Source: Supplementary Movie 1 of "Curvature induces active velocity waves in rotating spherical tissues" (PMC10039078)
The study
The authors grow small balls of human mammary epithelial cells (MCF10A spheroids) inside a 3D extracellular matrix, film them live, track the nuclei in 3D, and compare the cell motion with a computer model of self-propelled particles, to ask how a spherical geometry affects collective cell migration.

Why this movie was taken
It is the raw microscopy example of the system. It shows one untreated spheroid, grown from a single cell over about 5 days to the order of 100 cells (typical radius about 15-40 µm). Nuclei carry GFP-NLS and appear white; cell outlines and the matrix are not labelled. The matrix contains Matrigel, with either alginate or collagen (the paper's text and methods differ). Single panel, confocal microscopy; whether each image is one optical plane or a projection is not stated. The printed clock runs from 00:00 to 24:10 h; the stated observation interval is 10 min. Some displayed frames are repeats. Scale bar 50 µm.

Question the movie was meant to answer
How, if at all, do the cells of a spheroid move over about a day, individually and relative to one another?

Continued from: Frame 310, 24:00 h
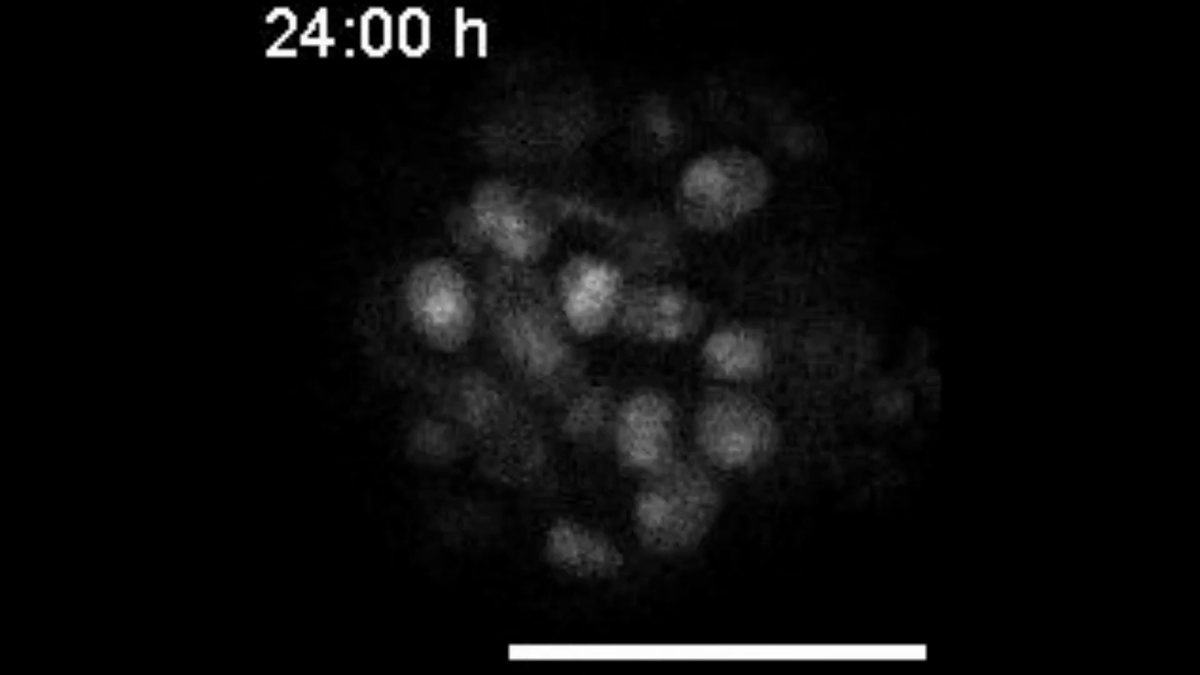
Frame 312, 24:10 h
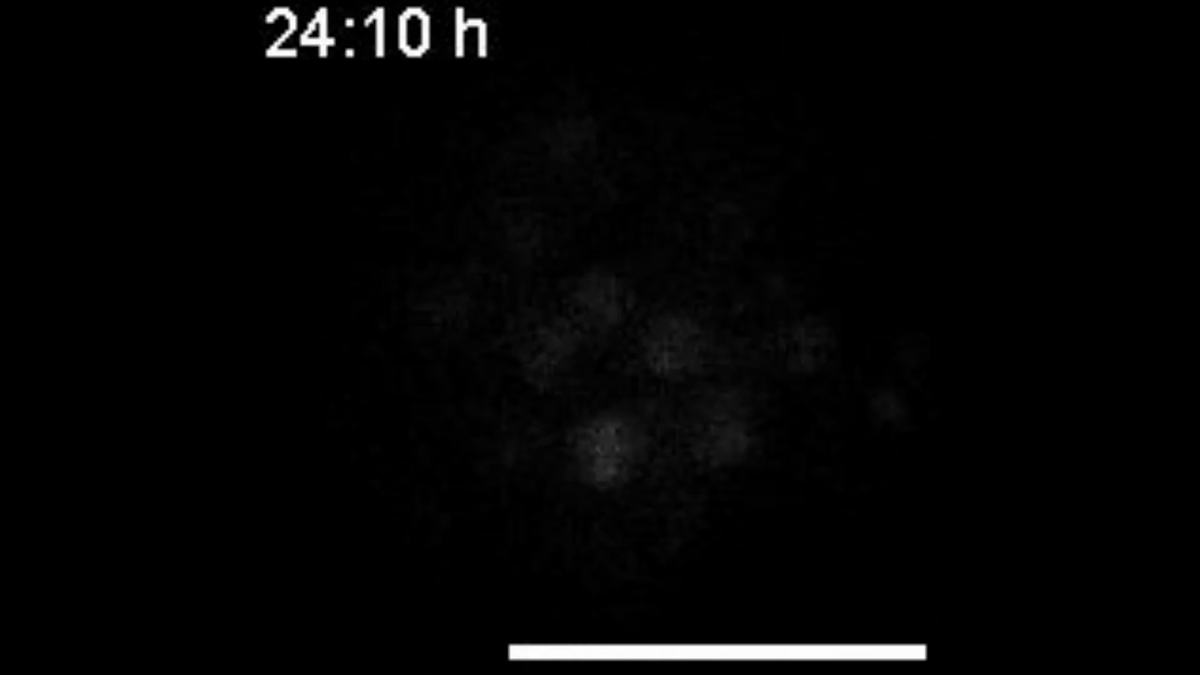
The spheroid's cells give no reliable evidence of a new behaviour in this last ten minutes. GFP-NLS drops severalfold everywhere at once, too abruptly for progressive bleaching and too synchronously for death or mitosis, so focus or acquisition probably changed again. Faint nuclei remain close to where the left-rim, upper-left and central ones lay, so the group has not dispersed. Their brightness order has changed, with a lower central nucleus now the brightest, which favours a shift in depth over uniform dimming. Small apparent displacements therefore cannot be read as migration, and the possible reversal at 24:00 stays untested.

Across the day, the followed cells were mostly carried with their neighbours as the closed epithelium rotated about a changing axis: first a counterclockwise turn, then from about 04:00 to 23:20 a sustained up-left roll, joined by strong counterclockwise turning from about 11:10 to 18:50. Outer-cell traction and adhesion could explain this coordination, but neither was labelled. Division is probable in a few cells, while local sliding and a lumen remain unproven.

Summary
The spheroid is a closed epithelium with no free edge, so cells that move together must circulate. From 00:00 its cells do so, turning counterclockwise at about 17 degrees per hour about an axis near the line of sight. The turn slows by 02:40, and from about 04:00 the cells mainly roll up and left through depth, emerging at the lower right and fading at the opposite edge. The in-plane turn nearly vanishes around 09:00-10:20, returns strongly from 11:10 to 18:50 with a peak of 25-28 degrees per hour at 14:00-14:40, then stops and weakly reverses from 19:40 to 21:10. Central cells move about 10 µm per hour at 04:00-08:30, up to 19 at 15:00-19:00 and about 8 at 22:00-23:20. Many neighbours keep their spacing, and the cluster stays about 65-70 µm across without visible escape. Outer-cell traction on the matrix probably drives rotation, with cell-cell adhesion coupling neighbours, but neither is labelled. A few cells probably divide meanwhile. At 23:40 the imaged depth probably changes, and at 24:10 the signal nearly vanishes, so the end says little about motion.

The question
The movie answers partly. It shows clearly that the cells are not caged: they circulate collectively as the spheroid rotates about an axis that changes over the day. Opposed flanks at 00:00-01:10 and 12:00-14:40 show turning, and cells passing over opposite edges at 08:30 and 17:20-18:00 show rolling. Neighbours mostly move together: three most likely cross the whole face from 10:00 to 13:00, each travelling 40-48 µm, and two central landmarks at 17:20-18:00 stay 13-14 µm apart. Individual sliding or neighbour exchange remains unresolved, because tilt, foreshortening and overlap can imitate both. The images after 23:30 cannot test persistence or reversal. One spheroid cannot show how general this is.

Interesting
The rotation persists all day but its axis wanders: near the line of sight, then near the image plane, then oblique, then near the plane again. Isolated epithelial spheres are reported not to hold a coherent axis, unlike acini anchored to ducts (PMC12424739), and a model in which polarity follows velocity can produce coherent rotation under confinement (PMC4686989). Outer-cell polarity may therefore align without any fixed reference. I am fairly sure of the wandering, but not of its cause. Tracking nuclei in 3D with a Rac or actin reporter, then inhibiting Rac or blocking integrins, would test this.

Mitosis may occur without stopping rotation. Compact nuclei at 01:40, 03:30 and 05:50 turn within 10-20 min into dim patches lasting about 30-50 min, then into compact nuclei, and one splits into two abutting nuclei by 05:00. Confidence is moderate, since no chromosomes or membranes are seen. A similar patch at 20:50-22:50 lasts too long to be convincing. H2B and membrane labels would settle it, and would show whether divisions perturb the axis.

Dark gaps among the nuclei appear and break up (09:20-10:30, 15:00-17:00). They could be cytoplasm or short-lived cavities in a spheroid without a stable lumen. Confidence in any cavity is low. Membrane, extracellular-dye and apical-marker imaging would distinguish these, and caspase-3 staining would test whether inner cells are dying.

